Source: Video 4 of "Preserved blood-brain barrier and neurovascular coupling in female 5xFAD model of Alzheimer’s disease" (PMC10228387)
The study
The authors use two-photon microscopy through a cranial window over the barrel cortex of anaesthetised mice to examine the blood-brain barrier and blood-flow responses in adult female 5xFAD mice, which deposit amyloid-β, and in wild-type littermates. One measure is the uptake of albumin from the blood by vessel walls, scored by counting small bright albumin dots ("punctae") there.

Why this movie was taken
It is part of the basic description of these punctae. Fluorescently labelled bovine serum albumin (BSA), injected as a bolus into the blood, labels the plasma inside vessels on the brain surface; bright dots at the vessel boundary are BSA punctae. Signal is shown in green; the dye is probably Alexa Fluor 488, but the caption does not say. Genotype is not stated. One panel, a single focal plane, taken 3–4 hours after injection. The printed clock runs from 00:00 to 12:05 min:sec over 26 frames (about 29 s apart if evenly spaced). Scale bar 20 µm.

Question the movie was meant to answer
How do the BSA punctae at the vessel boundary behave over time, and do they change position or stay in place?

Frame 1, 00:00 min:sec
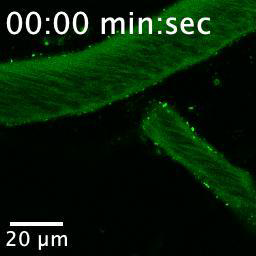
The system is the blood-brain barrier of living cortex: endothelial cells joined by tight junctions, wrapped by mural cells, with perivascular macrophages in the space outside and, below vessels on the brain surface, the astrocyte border of the cortex. Plasma albumin hardly passes between these cells. In brain endothelium generally, the small amount taken up enters by vesicles, through caveolae or adsorptive endocytosis, and is either sorted to lysosomes or carried across. The movie asks whether albumin collected at the wall travels or stays put over 12 minutes.

Three to four hours after injection, labelled BSA still circulates, filling a surface vessel about 24 µm wide and a narrower one of roughly 14 µm that leaves the focal plane at its blunt end. Oblique dark streaks in both lumens are probably red cells, which exclude the dye, passing during the scan, so blood is flowing. The surrounding tissue is nearly dark, so there is no gross leak.

Albumin has already accumulated as punctae along both walls, brighter and more clustered on the narrower vessel. They are probably endosomes or lysosomes in endothelial cells, though mural cells or macrophages could also hold them at this resolution. A few spots lie clear of either wall, including a small ring-like one, perhaps in perivascular or meningeal phagocytes; in other mice, cells outside vessels that stored blood-borne BSA-Alexa 488 proved to be macrophages (PMC6877292). Vessel type and genotype cannot be told from this frame.

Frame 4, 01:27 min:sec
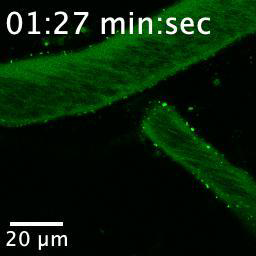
The vessel walls are holding most of their albumin in place while shifting some of it locally. On the narrower vessel, the largest deposit at its blunt end and several along both walls keep their positions. Free albumin in the plasma would be swept away within a fraction of a second, so these punctae must be bound to the wall or enclosed within its cells.

Some punctae are less fixed. On the upper wall of the wide vessel, neighbouring small dots shift by about 1 µm along the wall and change spacing, while the bright spot just outside the vessel stays still, so tissue drift does not readily explain it. This would fit endosomes jostling or making short, probably cytoskeleton-driven moves inside flattened endothelial cells. Faster runs could be missed at 29 s intervals, and dots changing focus could mimic movement.

The surrounding tissue stays dark, giving no sign of albumin release from the wall.

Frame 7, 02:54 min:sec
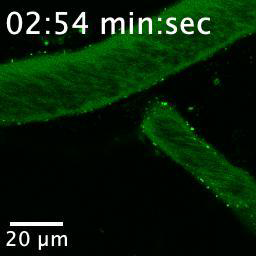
The wall's albumin stores are still mostly confined, with a few moving locally. Two neighbouring punctae on the upper wall of the wide vessel start about 2.6 µm apart, come too close to separate by 01:56, and are resolved as two again by 02:54, now as a faint dot just behind the brighter dot's former place and a bright one about 1.5 µm ahead of it. The dots on either side hold their places, which strengthens the case against tissue drift. Independent endosome motion inside a cell fits best, probably contact without lasting fusion, though whether these are the same two dots throughout cannot be certain.

On the narrower vessel's lower wall, one dot of a bright touching pair leaves its partner after 01:56 and steps about 2.5 µm toward the blunt end by 02:54, where it meets another resident dot. The partner does not move, so this carrier travels alone. Most other punctae keep their order, as expected of anchored or slow-moving late endosomes and lysosomes. The largest deposit at the blunt end now looks double, so it may be a cluster; a slight focus change could also reveal this.

No puncta is seen leaving the wall for the tissue, so there is still no visible sign of albumin delivery across the barrier.

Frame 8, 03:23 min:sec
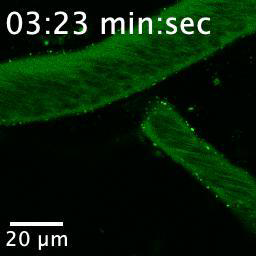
Some of the wall's albumin carriers are travelling along the vessel, not just jostling. On the upper wall of the wide vessel, the brighter of the two dots resolved at 02:54 appears to have moved about 2 µm further along the wall in 29 s, while its neighbours on either side and the bright spot outside the vessel barely move. Another dot further along shifts about 1 µm the same way, and one at the far end shifts slightly the opposite way, so neither tissue drift nor a push from blood flow explains the pattern.

If it is one dot throughout, its mean speed is about 0.07 µm/s. Microtubule motors typically run several times faster, so a brief run with pauses is plausible. The fainter partner can no longer be identified with confidence.

On the narrower vessel's lower wall, the carrier that left its partner earlier probably moves on: of the two dots touching at 02:54 one stays and one now lies about 3 µm nearer the blunt end. Most other punctae there hold their places. The blunt-end deposit resolves into a short row of dimmer dots, supporting a cluster, though focus could contribute. All the movement seen follows the wall, with none into the tissue.

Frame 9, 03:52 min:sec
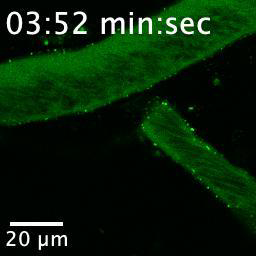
Albumin carriers in both vessel walls keep moving along them, each independently. On the wide vessel's upper wall, the puncta beside the bright extravascular spot has moved about 1.7 µm in 29 s, while its neighbours shift by half a micron or less. It goes the same way as the last interval's run and is probably the same carrier. A mean of about 0.06 µm/s over two intervals favours directed transport with pauses, probably on microtubules, over random jostling, but one track cannot prove it.

On the lower wall, an elongated deposit appears as two dots 1–3 µm away in the opposite direction, perhaps because two touching endosomes separated. A bright puncta further along that wall stays in place, so flow or drift explains this poorly.

On the narrower vessel's lower wall, the second carrier shifts nearly 2 µm more toward the blunt end and is now drawn out along the wall, while the dots behind it stay. Most other punctae hold position. The blunt-end row again resolves as two bright dots, so its earlier dimming probably reflected focus rather than dispersal. The tissue remains dark.

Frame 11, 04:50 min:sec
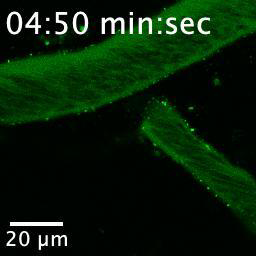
Two albumin carriers make long moves and then become hard to follow. On the upper wall of the wide vessel, the carrier runs about 2 µm further by 04:21, stopping just short of a dot that had sat on that stretch of wall since the start. By 04:50 only that older dot is distinct, so the carrier has either come too close to it to separate or dimmed out of focus. From 02:54 to 04:21 the likely track covers nearly 6 µm at a mean of about 0.07 µm/s, which favours directed transport inside the endothelium. Neighbours shift half a micron or less.

On the narrower vessel's lower wall, the second carrier has left its site midway along. By 04:21 it appears as a streak about 4 µm nearer the blunt end, roughly 0.14 µm/s, and by 04:50 only a faint dot remains slightly beyond. The punctae it left behind keep their order, so this is probably transport rather than loss of focus. In other work, nanoparticles inside brain endothelium also moved independently of blood-flow direction, and not as simple diffusion predicts (PMC8257611).

On the wide vessel's lower wall, the bright puncta stays while fainter ones appear on both sides, either moving in or coming into focus. No carrier is seen entering the tissue.

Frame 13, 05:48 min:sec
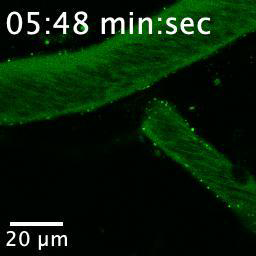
The long run on the upper wall of the wide vessel has stopped. By 05:48 a dot is again visible where the carrier was at 04:21, beside the older dot that never moved. It has probably been resting there and dimmed in between; a short overshoot and return is possible. On the lower wall, the bright puncta I called anchored and a fainter neighbour both shift a little over 1 µm the same way, mostly in the first half of the interval, so "anchored" was too strong: it was resting.

On the narrower vessel's lower wall, the second carrier is bright again and now moves back the way it came, by about 1.5 µm between 05:19 and 05:48, while the dots it left behind keep their order. A reversal would suit bidirectional microtubule motors, though identity is not certain after the faint frame.

That vessel also gains a dye-excluding body on its upper wall. Absent at 04:50, by 05:19 it is two-lobed and about 11 µm long; by 05:48 it is rounder, about 8 µm long and 5 µm deep, and has shifted roughly 2 µm away from the blunt end. Red cells in flow would pass too quickly, and wall punctae elsewhere stay sharp, so an adherent leukocyte changing shape as it crawls is likely; a local focus change is the alternative. The tissue shows no leak.

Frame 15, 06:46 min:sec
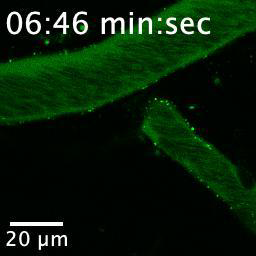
The wall's albumin carriers are moving in short steps separated by rests. On the upper wall of the wide vessel, a puncta near the extravascular spot shifts by about 1 µm in the first half of the interval, then rests, while that spot stays still. Of the pair where the long run ended, both keep their places; the partner brightens at 06:17 and then dims, so it is more likely drifting in focus than travelling.

On the lower wall, the bright puncta gains a close neighbour by 06:17, and the two remain side by side: probably endosomes gathering, though one could have come into focus. On the narrower vessel, the carrier midway along the lower wall fades and is lost, while the dots beyond it keep their order.

The dye-excluding body persists at the same size and shifts 2–3 µm further from the blunt end, which fits a slowly crawling leukocyte. By 06:46 a second, fainter dye-poor patch lies against the lower wall nearer the blunt end, where plasma had been bright until 06:17. It could be another cell at the edge of the focal plane. The ring-like body in the tissue also begins to fade, so the plane itself may be shifting slightly. No albumin spreads into the tissue.

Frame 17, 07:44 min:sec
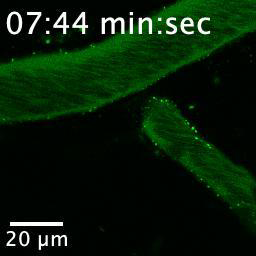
The dye-free body on the narrower vessel's upper wall behaves like a cell moving inside the vessel, and then abruptly goes. By 07:15 it has shifted a further 2 µm or so away from the blunt end; since 05:19 it has kept its size and averaged about 3 µm per minute, which suits a leukocyte crawling along the endothelium better than a focus change. By 07:44 it has almost gone from view and plasma fills the space it held. That needs at least 7 µm in 29 s, so the cell probably sped up, let go into the flow or left the focal plane. It is unlabelled, so its identity remains probable.

The dye-poor patch on the lower wall persists nearer the blunt end, about 6–7 µm across and only partly dark, as if a second cell lay mostly out of focus. The ring-like body in the tissue is lost by 07:15, so a small change of plane is likely.

The albumin carriers continue to rest and step. On the narrower vessel's upper wall, a second puncta appears nearly 2 µm from the brightest deposit by 07:15 and stays close, through arrival, splitting or refocusing. On the wide vessel's upper wall, one puncta steps about 0.9 µm after 07:15 while its nearest neighbour barely moves; the lower-wall pair remains two dots. The tissue shows no spreading albumin.

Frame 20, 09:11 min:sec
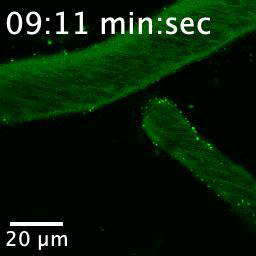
The wall's albumin carriers mostly rest and gather into small groups in this interval, and no long run is evident. On the wide vessel's lower wall, the pair stays together as a tight, bright cluster. Endosomes docking against each other would explain that, but fusion cannot be resolved. On the upper wall, the dot where the long run ended still has its older neighbour beside it; the neighbour becomes brighter and double by 09:11 while the first remains faint, so neither has travelled.

On the narrower vessel's upper wall, the puncta beside the brightest deposit steps about 1.3 µm toward the next deposit by 08:42 and is only a dim spot near its starting place at 09:11, through shuttling, joining that deposit or loss of focus. The main deposits keep their order.

The dye-poor patch on that vessel's lower wall darkens at 08:42 and shifts about 3 µm toward the blunt end. This is opposite to the first cell's travel, so if both are leukocytes, blood flow is not simply dragging them. A changing focal plane could account for the darkening, less easily for the shift.

The extravascular spot, which I treated as still, creeps roughly 0.7 µm over these frames while nearby wall punctae do not follow. It could lie in a motile perivascular or meningeal phagocyte. The tissue stays dark.

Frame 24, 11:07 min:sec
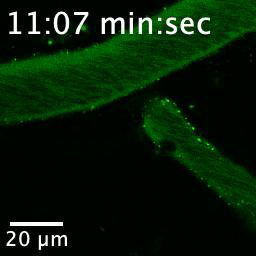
The narrower vessel now holds an arrested blood cell on its lower wall near the blunt end. The dye-poor patch that had been shifting along this wall since about 07:44 settles by 09:40, is clearly rounded by 10:09 and is nearly free of dye from 10:38, about 6–7 µm long and 4 µm deep, staying within half a micron or so while plasma labels the lumen around it. Red cells in flow would not linger, and slow arrival followed by arrest suits an adherent leukocyte settling on the endothelium. Part of the darkening may come from the cell and the focal plane coming into line. The cell is unlabelled and no crossing is seen. In other work on mouse pial vessels, leukocytes adhered mainly in venules after injury and hardly at all in uninjured controls (PMC3610295), so this vessel may be a venule, and the window or the disease model could have activated it.

The albumin carriers keep alternating rest and short steps. On the wide vessel's upper wall, one puncta rests until 10:38, then moves about 1 µm while its neighbour stays put. The lower-wall cluster becomes one dimmer dot by 10:38, through fusion, separation or defocus. The extravascular spot has almost stopped creeping. Most deposits on the narrower vessel keep their order, and the tissue stays dark.

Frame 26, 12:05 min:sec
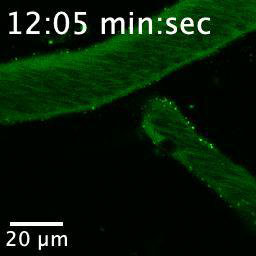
The probable leukocyte on the narrower vessel's lower wall stays arrested for its second minute. Its dye-free body holds the same place at 11:36 and 12:05, while the streaks in the lumen show that blood keeps passing. By 12:05 its outline is less round and a bright wedge of plasma lies against its blunt-end side. It may be spreading on the endothelium and sheltering a pocket of red-cell-poor plasma, though focus could contribute; no crossing is seen.

The albumin carriers are mostly resting. On the wide vessel, the main upper-wall dots and the lower-wall puncta stay within about half a micron. On the narrower vessel, the blunt-end cluster rearranges, and a lower-wall dot near the arrested cell is lost as another brightens about 5 µm further along, through transport or refocusing.

Over 12 minutes, then, most punctae rest or make micron-scale steps, and a few probably travel further along the wall. No visible release into tissue occurs, but diffuse or slow transcytosis could go undetected.

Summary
Brain endothelium keeps plasma albumin in the blood, taking up only a little in vesicles. Labelled albumin still fills both flowing vessels 3–4 hours after injection, and uptake has left punctae along their walls, probably endosomes or lysosomes in endothelial cells.

Over 12 minutes most punctae rest, jostle or step about 1 µm. Two probable carriers go further. On the wide vessel's upper wall, one covers nearly 6 µm between 02:54 and 04:21 (about 0.07 µm/s), then rests beside a dot that was already there. On the narrower vessel's lower wall, another leaves a touching partner after 01:56, covers about 11 µm toward the blunt end by 04:21 (about 0.08 µm/s) and comes back 1.5 µm between 05:19 and 05:48. Neighbours that stay put or move the opposite way argue against drift or flow as the cause and favour transport inside cells. On the wide vessel's lower wall, punctae pair by 06:17, cluster and appear as one dot by 10:38, though fusion cannot be resolved.

In the narrower vessel, a dye-free body about 8 µm long appears on the upper wall by 05:19, moves along it at about 3 µm per minute and is almost gone by 07:44. A second shows as a faint patch on the opposite wall from 06:46, shifts about 3 µm the other way, and is arrested and dark by 10:38, staying to 12:05. Both are probably leukocytes. No albumin visibly spreads into the tissue.

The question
The punctae do both: they stay at the vessel boundary, but some change position along it. The movie answers this partly. It shows resting clearly: one bright deposit on the narrower vessel's upper wall stays within about 0.7 µm from 00:00 to 12:05, little more than the slow drift of the whole field. Micron-scale movement is also well supported at 01:27, 02:54 and 10:38–11:07, because neighbouring punctae do not follow. The two longer runs are probable, because similar dots must be matched across 29 s gaps and each carrier passes or meets other dots. One focal plane, which shifts slightly around 07:00, cannot separate disappearance from defocus, or give the mobile fraction. No puncta is seen crossing into tissue, but slow or diffuse transcytosis could be missed.

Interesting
1. The dye-free bodies may be leukocytes crawling in opposite directions on opposite walls (05:19–07:15 and 07:44–09:11), the second then arresting (10:38–12:05). Leukocytes adhere mainly in pial venules, and rarely in uninjured controls (PMC3610295), so this could indicate venular inflammation. I am fairly confident of the arrest and of the first cell's movement, less of the second's approach, because the focal plane shifted. Labelling leukocytes with anti-CD45 or rhodamine 6G, in both genotypes and with z-stacks, would test this.

2. Two runs of roughly 6 and 11 µm, in different vessels, suggest motor-driven endosome transport parallel to the wall, perhaps sorting albumin toward lysosomes. The second also seems to reverse. In other work, nanoparticles inside brain endothelium moved independently of flow direction and not as simple diffusion predicts, although directed motion was not apparent in pial vessels (PMC8257611). Confidence is moderate for directed movement and low for the mechanism. Faster volumetric imaging with endothelial Rab5, Rab7 or LAMP1 reporters would identify the compartment; microtubule disruption would test the motor.

3. The bright spot outside the wide vessel ends about 1.6 µm from its starting position, mostly in a direction the field does not drift, so my doubt about its motility may have been too strong. It could be cargo in a perivascular or meningeal macrophage. Confidence is low, since the ring-like body's fading suggests focus changed. Co-labelling for CD206 in z-stacks would test it.

